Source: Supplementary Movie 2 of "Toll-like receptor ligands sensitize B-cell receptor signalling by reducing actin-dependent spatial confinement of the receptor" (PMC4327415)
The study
The authors use single-particle tracking to follow individual BCRs in the plasma membrane of mouse splenic B cells, and test how Toll-like receptor ligands and the actin cytoskeleton affect their motion.

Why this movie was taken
It is the LPS condition, for comparison with B cells cultured in the survival cytokine BAFF alone. B cells were cultured overnight with BAFF plus LPS, sparsely labelled with biotinylated anti-IgM Fab fragments and streptavidin quantum dots (655 nm), and attached to a coverslip coated with non-stimulatory anti-MHCII. Each bright spot is meant to be one IgM-containing BCR on the ventral cell surface; quantum dots can blink. The left panel appears to be the raw fluorescence and the right the same field with tracks overlaid. Tracks were classified as free or confined; the paper's figures use cyan for free and red for confined, so blue here is probably confined (not stated). Filmed at 33 frames per second, about 10 s. No scale bar or clock.

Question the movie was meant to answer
How do individual BCRs move in the membrane of LPS-cultured B cells, and how much area does each cover?

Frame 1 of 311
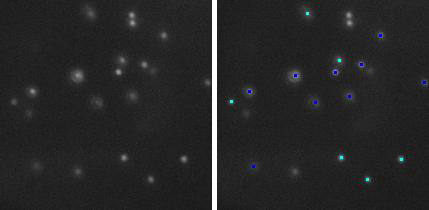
Each B cell carries many thousands of IgM receptors, membrane immunoglobulin paired with the Igα/Igβ signalling chains, which diffuse laterally in the plasma membrane. Work on other B cells shows that the cortical actin meshwork just beneath acts as a fence, trapping receptors in small zones. That limits how often they collide with one another, with co-receptors or with antigen, and helps keep resting signalling low. LPS acts through TLR4, and overnight exposure could remodel this cortex, so the test is whether receptors in primed cells roam farther or stay caged compared with BAFF alone. Monovalent Fab labels IgM without crosslinking it, and the anti-MHCII coat holds cells down without engaging the receptor.

At the start, about twenty labelled receptors are scattered sparsely enough to follow mostly one by one, though one pair nearly touches. Fifteen carry track markers: six are classed as free and nine as probably confined, and the two classes lie side by side, so mobility may differ over short distances. Those classes come from whole trajectories, and a single frame shows no motion. Cell borders are invisible, so receptors cannot be assigned to cells. The hazier spots may lie off the ventral membrane, and the brightest may carry several dots.

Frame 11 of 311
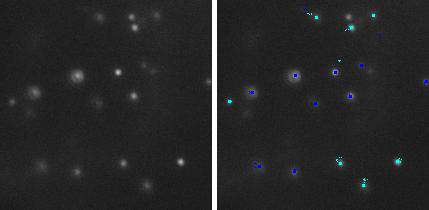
Over about 0.3 s, IgM receptors in these LPS-cultured cells move very unequally. Several free-class receptors wander in short, kinked paths: the three in the lower right each end a few spot-widths or less from their start. The small bright confined receptor and the brightest spot barely shift, so stage drift cannot explain the wandering. This fits Brownian diffusion in some patches of membrane, with others probably held by the actin cortex or bound to something immobile. The classes overlap at this timescale, though: one hazy confined receptor at lower left shifts about as far as some free ones, while a free one near the centre hardly moves before vanishing.

The nearly touching pair separates slightly, so its members are not stably joined. The elongated upper-left spot, earlier counted as one receptor, resolves into two that part. Other labels fade, and one of the lower-right receptors goes dark and returns nearby, as blinking would produce, so disappearance does not show internalization.

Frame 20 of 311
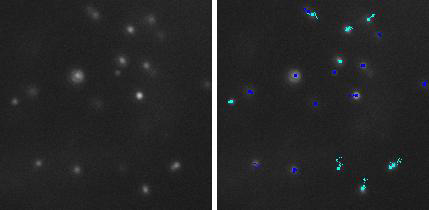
IgM receptors go on exploring the membrane unevenly over the next 0.27 s or so. Free-class receptors as a group step farther, with a median of roughly half a spot-width in 0.15 s against about a fifth for confined ones, but the ranges overlap. The free receptor at far lower right adds about a spot-width to its path, moving away from its start. A probably confined receptor right of centre travels about as far, in mostly one-way steps, outpacing the free receptor at far left. A confined receptor can move freely until it meets the edge of its zone, so this may be motion inside a larger corral; chance or a drifting corral would look similar.

The upper-left pair, which had parted, closes again to near contact. Such encounters need no binding: two diffusing receptors can meet repeatedly.

The free receptor near the centre, dark earlier, reappears almost where it vanished, strengthening the blinking explanation. The brightest spot stays lit and fixed, as an immobile cluster or several dots might.

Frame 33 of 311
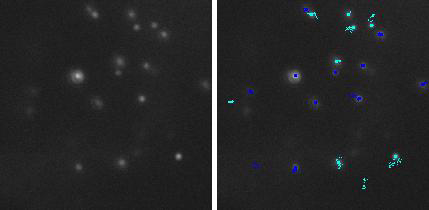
IgM receptors in these LPS-cultured cells often retrace membrane they have already visited over the next 0.4 s or so, so path length exceeds new area covered. The free receptor at far lower right turns back toward its starting level, and its neighbour, after going dark, returns within its own earlier track. Brownian motion naturally doubles back like this, so reversal alone does not show a barrier.

The confined receptor right of centre steps farther from its start, then shuttles back and forth over a short distance. This ends its one-way run and fits a corral edge, though chance remains possible. Two free receptors near the top each add roughly a spot-width, while the small bright confined receptor brightens and dims in place.

The lowest free receptor stays lit briefly after its track stops, so track ends are not always blinking. A new free track begins near the top within half a spot-width of where the upper member of the starting pair went dark about 0.3 s earlier. That receptor has therefore probably just relit, having barely moved while dark.

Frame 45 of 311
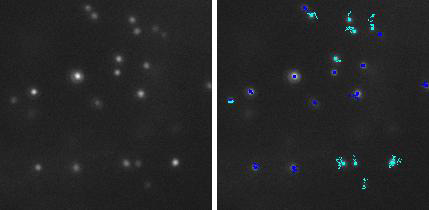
IgM receptors keep reusing small areas of membrane over this roughly 0.36 s. The free receptor at far lower right steps back into its earlier path, thickening a compact patch, and the confined receptor right of centre stays near its recent positions, which favours a corral over continued directed motion. Two free receptors near the top almost touch, then move apart, and the upper-left pair separates again: more brief encounters without stable joining.

Several dark labels return close to where they vanished, including the two confined receptors at lower left and an untracked faint spot at the end of the lowest free track. Blinking is therefore likely, though a slow-moving receptor would be easiest to find again.

At far left, a probably confined track starts on top of an old free one. If this is the same receptor, either its mobility changed or blinking split one trajectory into differently classified segments; a neighbouring receptor is also possible. A new free track beside the lower-right receptor belongs to a faint spot already visible before tracking began.

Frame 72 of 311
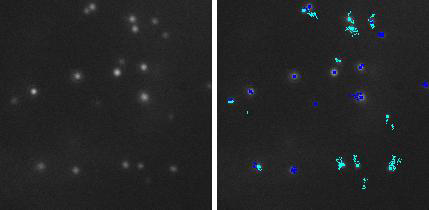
Over this roughly 0.8 s, most IgM receptors enlarge their patches slowly rather than crossing new membrane. The free receptor at far lower right extends its patch by about a spot-width. The confined receptor right of centre creeps just past its earlier patch within the first 0.2 s, by less than half a spot-width, then jitters there. That keeps a corral plausible, but one whose edge shifts or leaks; slow unhindered diffusion would look the same.

At lower left a confined receptor's label goes dark, then a spot returns slightly displaced as a new free track. At upper right the reverse occurs: a confined track starts within an old free one after darkness. With the earlier far-left case, this suggests short segments classify one receptor inconsistently, though real switching or neighbours could contribute.

The upper-left pair merges, then parts with its tracks on exchanged sides: either the receptors passed each other or the tracker swapped them. The brightest spot repeatedly dims without going dark, as several dots blinking independently would.

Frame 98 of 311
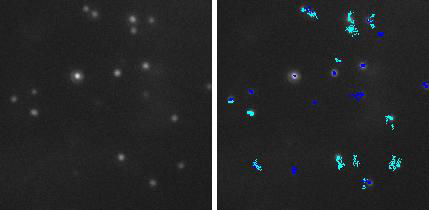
Free-class IgM receptors mainly recross ground they already covered in this roughly 0.8 s. The one at far lower right crosses its patch to the opposite side in a rapid shift, then lingers there. Its free neighbour to the left climbs back to the upper end of its own patch. Brownian motion revisits ground this way, so overlapping paths alone do not reveal a corral. The confined receptor right of centre shuttles within about a spot-width before its label dims sharply in the last frame, which is compatible with a loose corral but too brief to decide.

At the lowest site a confined track begins on the old free one, then moves about a spot-width beyond it. This again suggests that short segments can give one receptor different classes, though a neighbour could also explain it. The upper-left pair separates again, one member crossing an older free path, so no lasting association appears. At far left, just below the confined receptor there, a faint label brightens near a short old free track and gains a new free one, as blinking predicts.

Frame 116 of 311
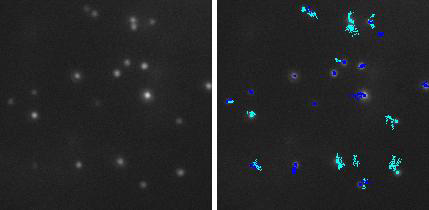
Some IgM receptors now enter fresh membrane at the edges of their patches, so those outlines were not fixed walls. Over about 0.55 s, the free receptor at far lower right crosses back through its patch, then exits below it. The free receptor above it blinks, links the two parts of its old path, and steps sideways by roughly a spot-width. Free receptors on average step about twice as far as confined ones, but class does not fix any one receptor's motion: the lowest, probably confined receptor crosses the old free track to its opposite side, about two spot-widths. Such excursions fit unhindered diffusion or hops between leaky actin corrals; paths this short cannot separate the two.

The confined receptor right of centre instead edges along by about half a spot-width and lingers at one end of its patch, suggesting a slow zone, a boundary or chance. Its label recovers from the one-frame dip at once, as a blink would. The formerly brightest immobile spot drops to a lower level, which several labels or one fluctuating dot could produce. The two free receptors near the top nearly touch, part, and close again, without lasting association.

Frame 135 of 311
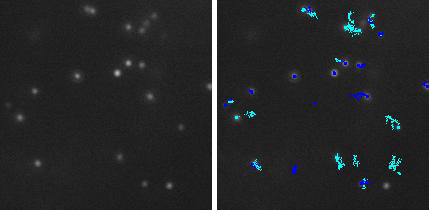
Two free-class IgM receptors now leave the patches they had been recrossing, so the earlier clustering did not mean permanent trapping. At far left, the free receptor just below the confined one lingers in its patch for most of this roughly 0.6 s, dims, then travels nearly three spot-widths outward in the last 0.2 s. It covers that distance in successive small steps with its label lit, so this is one receptor moving rather than a neighbour's dot switching on. The confined receptor just above brightens and dims in place, ruling out stage drift. A pause then a run resembles escape from a leaky actin corral, but ordinary Brownian motion could look similar. A fainter, probably confined receptor at the far-left edge slips about a spot-width in a similar direction.

The receptor at far lower right exits more gradually, and its track stops while its label stays lit and moving. The drawn path therefore underestimates the membrane it covers. The near-touching pair at the top also separates widely, one member extending its path sideways.

The immobile spot flares again, then falls, so its earlier drop was reversible, as blinking would produce.

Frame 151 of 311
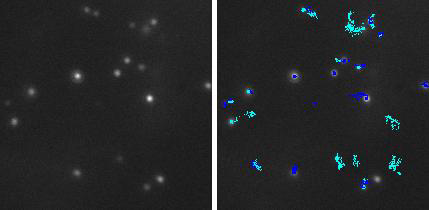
Receptors keep leaving their patches over this roughly 0.5 s, so the earlier excursions were not isolated. The far-left free receptor dims, recovers near the same place, then steps about a spot-width farther outward and stays there. The confined receptor above also shifts the same way by about half a spot-width. Chance, or membrane carrying both if they share a cell, could explain this. The brightest fixed spot holds still, excluding stage drift.

That shifting confined receptor gains a new free track while its label stays lit, so a real mobility change or a tracker break is likelier there than blinking. A second class change, above and right of the centre, differs: its label fades out for a frame just before the new free track starts, so blinking could have split that path.

The untracked receptor at far lower right moves about two spot-widths, mostly in the first 0.15 s, so the drawn map still underestimates coverage. Right of centre, the confined receptor flares but hardly moves, consistent with a slowed receptor or cluster. At lower left, a label relights by its old confined track, as blinking predicts.

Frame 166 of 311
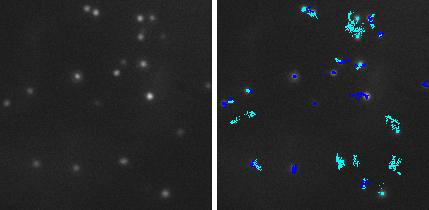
IgM receptors both break new ground and double back in this roughly 0.45 s, as random walks do. The untracked receptor at far lower right first drifts sideways, then turns and moves more than two spot-widths farther from its old patch in the last 0.2 s. It picks up a new free track near that turn, leaving much of its journey undrawn. The far-left free receptor instead drifts inward by between one and two spot-widths before its label goes dark, still short of its original patch. This partial return fits free diffusion across the gap, and does not decide for or against an earlier escape from a corral.

Two free receptors near the top converge to about two spot-widths, stay resolved, then separate, filling much of the hollow inside their curved path. That hollow was therefore not excluded membrane, just not yet sampled.

The upper-left pair blinks out of step without moving much, supporting two separately labelled receptors. Labels return beside three old tracks, at lower left, lower centre and right, again as blinking predicts. The confined receptor right of centre barely shifts, so its slowdown persists.

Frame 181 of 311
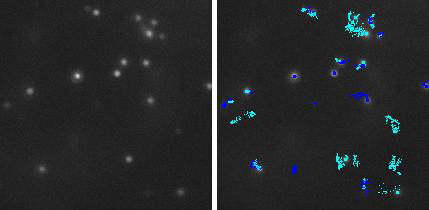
IgM receptors take uneven steps in this roughly 0.45 s, and two gaps between old patches turn out to be passable membrane. The lower-centre free receptor leaves its patch within about 0.1 s, then loiters in the gap beside the neighbouring free patch. The far-left label relights between its two old patches before going dark, which fits a return inward. Neither gap was therefore a fixed barrier, though leaky fences remain possible.

The far lower-right receptor travels more than a spot-width sideways, mostly in one quick burst partway through. Its track points are spread widely, unlike its earlier compact patch, suggesting faster diffusion or fewer obstacles here; a run this short could still be chance.

The confined receptor right of centre steps about half a spot-width beyond its patch early on, then stays near there, so its slowdown was not complete arrest. Its label also dims, as several blinking dots would. At the lowest site a label relights beside its old tracks, then fades, again fitting blinking.

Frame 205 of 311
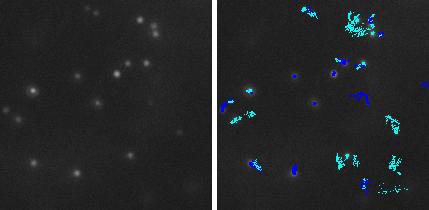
IgM receptors keep alternating pauses with quick shifts over this roughly 0.73 s. The lower-left receptor lingers at one end of its patch, then in the last quarter-second recrosses more than a spot-width to the other end. Brownian motion or a corral could produce this. The probably confined receptor above the centre approaches its small bright neighbour, then retreats about a spot-width, while that neighbour stays put. So mobility differs over a short distance, perhaps because the neighbour is tethered.

Near the top, two receptors overlap, then reappear close together, one lying in the previously untracked gap beside the confined patch. Their identities may have swapped, but that gap is evidently passable.

The far lower-right receptor moves farther sideways, then becomes a faint haze and loses its track. Its membrane may curve away from focus, although fast motion would also blur it.

The brightest fixed spot goes nearly dark, then relights dimmer, weakening my case for several dots: one fluctuating dot could suffice. Labels relight on old tracks at centre, lower centre and far left, as blinking predicts.

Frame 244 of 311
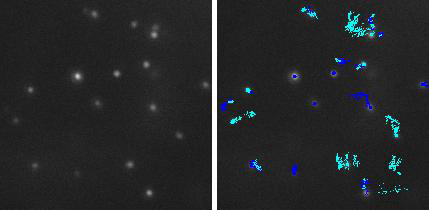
IgM receptors mostly extend or recross known membrane over this roughly 1.2 s, with no clear difference in step size between classes here. The confined receptor right of centre relights at the end of its old patch and creeps past it by about half a spot-width, which weakens the idea of a fixed corral edge. The lower-centre free receptor, after a dark spell, travels down through the gap between two patches, then steps partly back.

The confined receptor above the centre swings onto its old free track, turns and comes within about two spot-widths of its small bright neighbour. It then retreats and only afterwards goes dark. The neighbour keeps its place and its label fluctuates before, during and after the approach, so nothing indicates joining.

At the lowest site a haze sharpens into a receptor beside the old confined track. That suggests membrane or receptor returning to focus more than simple blinking, although it could be a different receptor, perhaps the lost far lower-right one.

The brightest fixed spot recovers through dim and bright spells without moving, so one fluctuating dot or several remain possible.

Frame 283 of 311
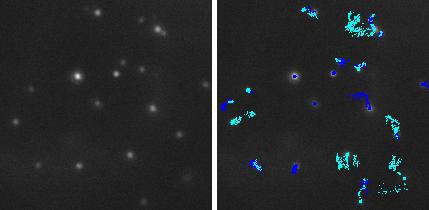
IgM receptors mostly recross familiar membrane over this roughly 1.2 s. The lower-centre free receptor climbs back through the gap it entered earlier, adding points there mainly in the first 0.4 s, so that gap stays passable.

At the lowest site, the receptor shifts sideways, lingers for about half a second, then moves downward onto fresh membrane. Its new track is free, although the preceding one was confined, and its label never clearly went dark; real switching or a broken track could explain this. The right-hand free receptor changes the other way, gaining a confined track after relighting in place.

A haze returns at far lower right, between that receptor's two old tracks. Because the lowest receptor is lit simultaneously, my suggestion that they were the same receptor looks less likely.

Above the centre, the confined receptor relights beside its fixed bright neighbour, and they remain separate. Near the top, a free receptor closes on a relit confined one within about 0.2 s, too briefly to show binding.

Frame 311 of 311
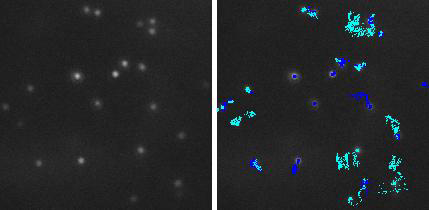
IgM receptors in these LPS-cultured cells end by both filling old gaps and leaving familiar membrane. Over this roughly 0.85 s, the far lower-right haze sharpens into a free-class receptor that wanders through the space between its old tracks, so that space was unsampled rather than forbidden. Its sharpening fits a return to focus, though slower motion would also reduce blur. The lower-centre receptor lingers in its patch, then in the last quarter-second passes the top of the neighbouring patch onto fresh membrane. The lowest receptor does the reverse, moving sideways early, then pausing. A probably confined receptor at lower left, the one nearer the centre, also leaves its compact patch, climbing more than a spot-width onto fresh membrane. Such pauses and runs fit Brownian motion or leaky actin corrals.

The confined receptor right of centre and its small bright counterpart near the centre barely move, and the top receptors separate again. Mobility thus stays heterogeneous, with no lasting association evident. Blinking and undrawn segments make the tracks underestimate coverage, and this field alone cannot credit any of it to LPS.

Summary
IgM B-cell receptors diffuse laterally in the plasma membrane. Other work shows the cortical actin meshwork confines resting receptors (PMC6978525). In these LPS-cultured cells, mobility was mixed throughout. Several receptors wandered from the first 0.3 s, while the brightest spot and a small bright one near the centre stayed nearly fixed to the end (9.4 s), so stage drift cannot explain the motion. Until about 3 s, wandering receptors mostly recrossed compact patches. From about 3 to 6 s some left them: the far lower-right receptor moved several spot-widths away, and a far-left one ran nearly three spot-widths outward in 0.2 s. The far-left one later came about halfway back, then hovered around its outer patch. After 5 s, receptors filled gaps between old tracks, showing that those gaps were accessible. This pattern fits random walks, with or without leaky actin corrals. Neighbours met repeatedly without visible lasting association. Labels often vanished and relit near old tracks, as blinking predicts.

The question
Receptors move heterogeneously: some hold within about a spot-width, and others cover patches several spot-widths across by pausing, doubling back and stepping outward. Frames 1 and 45 show early divergence, frames 135 and 181 the far lower-right receptor's departure, and frame 311 the accumulated coverage, including a broad area near the top visited by several receptors. Compared with the paper's BAFF-alone movie, where spots have the same width, coverage is clearly larger here. The typical tracked receptor spreads about 0.6 spot-widths around its mean position, against about 0.2 with BAFF, and its mean squared displacement over 0.3 s is roughly tenfold higher. Free class also dominates the final map here, and confined class the BAFF one. With one field per condition, this agrees with an LPS effect without proving it. Distances are relative, because there is no scale bar, tracks break, and some motion goes undrawn. Class is informative on average, free receptors having about three times the mean squared displacement of confined ones over 0.3 s, but individuals overlap. The probably confined receptor right of centre crept nearly five spot-widths from its start by the end.

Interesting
1. Tracks at one site often carry both classes, as at lower left and the lowest site. Receptors may switch between trapped and free states, but broken tracks or neighbours could explain this. Confidence in real switching is low. Test with a non-blinking label, long trajectories and hidden-state analysis, with and without actin disruption.

2. The upper-left pair stays within a few spot-widths from early on to the end, repeatedly meeting and parting. They might share a corral rather than bind; slow diffusion could suffice. Confidence is high for proximity, low for a shared corral. Test with two-colour labels and live actin imaging, comparing pair motion with simulated independent diffusion.

3. The brightest spot fluctuates but stays fixed, while other receptors move. It could be a tethered receptor, a cluster, or a dot stuck to glass. Confidence is high for immobility, low for cause. Test with step-intensity counting, label-only controls and actin disruption.

